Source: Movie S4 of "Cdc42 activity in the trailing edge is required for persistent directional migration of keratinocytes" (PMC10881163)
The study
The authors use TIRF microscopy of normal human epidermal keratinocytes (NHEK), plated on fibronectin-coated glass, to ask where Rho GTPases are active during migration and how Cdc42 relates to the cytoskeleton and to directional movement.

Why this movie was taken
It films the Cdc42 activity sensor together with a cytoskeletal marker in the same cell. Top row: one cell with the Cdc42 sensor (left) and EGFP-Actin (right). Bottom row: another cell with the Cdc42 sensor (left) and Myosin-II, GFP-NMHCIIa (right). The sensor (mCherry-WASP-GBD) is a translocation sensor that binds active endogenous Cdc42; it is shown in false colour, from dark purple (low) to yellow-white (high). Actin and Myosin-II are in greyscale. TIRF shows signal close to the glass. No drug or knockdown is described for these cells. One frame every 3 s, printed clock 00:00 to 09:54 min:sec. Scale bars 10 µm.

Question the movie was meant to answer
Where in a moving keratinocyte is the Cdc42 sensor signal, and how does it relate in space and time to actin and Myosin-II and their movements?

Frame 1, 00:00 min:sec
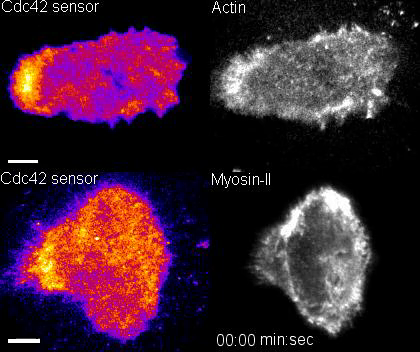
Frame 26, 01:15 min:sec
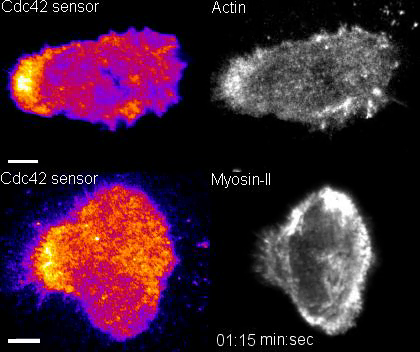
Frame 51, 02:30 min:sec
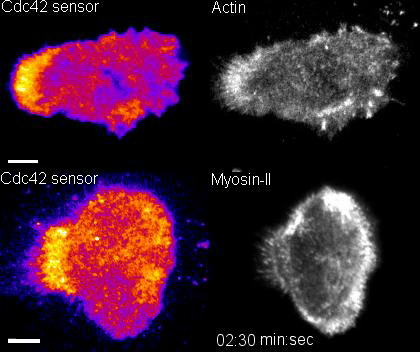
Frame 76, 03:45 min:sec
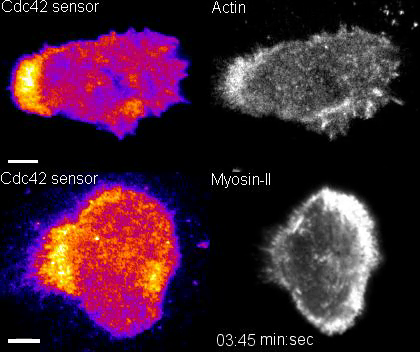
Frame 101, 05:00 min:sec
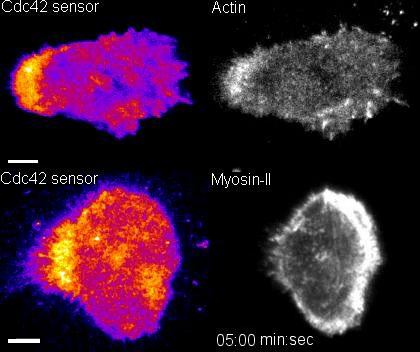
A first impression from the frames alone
A flank changes from a thick stable Myosin-II bundle to a Cdc42-rich edge with a comb of short strands, in that order. Seen: a thick bright bundle occupies this flank at the start, thins to a short bar by about 03:45, and gives way to puncta inside the edge around frames 102-125. The bundle is gone by about frame 142. The Cdc42 strip flashes near frame 76, then becomes recurrent from about frame 119 as the bundle breaks up. By frames 182-199 a comb of short Myosin-II strands covers the flank. Inference: loss of the tension-bearing bundle may permit Cdc42 activation and inward flow there, or Cdc42 may help remodel the bundle. The notes link the strip with flow but do not identify bundle loss as an earlier step. Thinning begins before the strip is visible, which weakly favours bundle loss first.

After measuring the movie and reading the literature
Cdc42 zone spreads where a myosin bundle fades
In one crawling skin cell, a thick band of the motor protein myosin on one side of the rear thins over several minutes and the zone of active Cdc42 then spreads along that edge, but the same cell's other side gains Cdc42 while its myosin band thickens, so whether losing the band matters is untested.

A migrating keratinocyte retracts its rear by an inward flow of actin and myosin, and active Cdc42 sits in that rear. What happens when the zone expands along a flank that starts with a thick Myosin-II bundle? No perturbation and no second cell with sensor plus Myosin-II is available, so cause cannot be tested, and the one internal check went against bundle loss as a requirement.

The described changes are real in one flank of one cell. A band 2.5-4.5 um thick thins to a bar, breaks into puncta and gives way to a comb of short strands. The Cdc42 signal climbs the flank from the lobe: half-rise at frame 47 beside the lobe, 66-79 in the lower flank, 102-114 further up, brightening in irregular pulses. The outline barely moves, total myosin is nearly constant and the local interior does not brighten.

The order holds with limits. By first crossing, bundle half-loss leads sensor half-rise at 13 of 13 neighbouring angles, by a median of about two minutes. By last crossing it reverses at 2 of 13. Near the lobe, sustained sensor onset occurs with about half the bundle still there, and an outer Cdc42 strip coexists with the remaining bar. Thinning is already under way when filming starts. Flow clearly accelerates only near the lobe.

The cell's other flank disagrees: Cdc42 spreads there too, yet its myosin band ends thicker and brighter. That band is thinner and forms at the inner border of the flowing zone, and it dipped briefly beforehand, so it may not be equivalent. Still, lasting bundle loss is not needed everywhere in this cell.

My preferred account, inferred, is that the trailing edge widens and myosin is redistributed as the cell polarises, with bundle loss as one part. Widening of the Cdc42 zone was seen in 1 of 3 other sensor movies measured. A permissive role for bundle loss is less likely; Cdc42-driven flow may finish the dismantling.

The paper shows this cell in Fig 2B, but its kymograph misses the flank. It already reports Cdc42 with rear flow and an inhibitory effect of actin on Cdc42. What is left as new is a single-flank time course. Searches found no direct precedent, with limited reach. The decisive experiments are many sensor/Myosin-II cells with a volume marker, and local bundle cutting.

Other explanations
1. Permissive bundle loss switches Cdc42 on (about 12%). For: bundle half-loss leads by a median 2.1 min on this flank; the paper's latrunculin result shows actin can restrain rear Cdc42. Against: lower flank; sensor onset with about half the bundle present at 216-222; bundle loss does not track the sensor front at 231-246 (half-loss 26-64, sensor 102-114); order reverses at 2 of 13 angles by last crossing. In the top cell an actin bar persists beside a Cdc42 patch (by eye). Latrunculin does not isolate bundle tension.
2. Cdc42-driven flow dismantles the bundle (about 18%). For: streaks replace the bundle at 216-222 as the sensor arrives; the remnant at 228-234 breaks up around or after sensor rise. Against: most thinning precedes a detectable sensor rise. It could drive only the final step.
3. Geometry or optics (about 10%): ventral contact or edge thickness, with no volume marker in S4. Against: stationary outline; local interior flat or falling while the strip rises; myosin and sensor move in opposite directions, contrary to bleed-through. Not excluded.

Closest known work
Nearest, opened: PMC10881163 (source). Same cell; Cdc42 lies at the flowing rear and actin restrains it. Left as new: only the time course on one flank, a thick Myosin-II bundle fading as the Cdc42 zone spreads over it. PMC4714978 (opened, passages): stress fibres are maintained by tension and disassembled when relaxed; the returned passages do not discuss Cdc42 dynamics. PMC5863766 (opened by keyword, no match; abstract only otherwise): rear-driven initiation of migration. PMC3940853 (not opened; abstract): MRCK as a Cdc42 effector acting on myosin, consistent with rival 2. Remembered leads on keratocyte rear symmetry breaking and on bundle versus protrusive-network competition were searched for but not returned, so untested.

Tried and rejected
Rejected: bleaching, duplicate frames, misregistration, outline sweeping into the zone, a whole-cell sensor fluctuation behind the pulses (correlation with core -0.26). Threshold test: at 213-231 deg bundle half-loss (first crossing) stays before sensor half-rise for all thresholds 130-230. Against or failed: last-crossing order reverses at 2 of 13 angles; no clear pulse period; upper-flank flow onset not datable; zone lengthening absent in S5 and S6; top-cell actin bar with adjacent Cdc42 patch viewed, not measured. S7 opened but not viewed; its content is shown in Fig 2E,F.

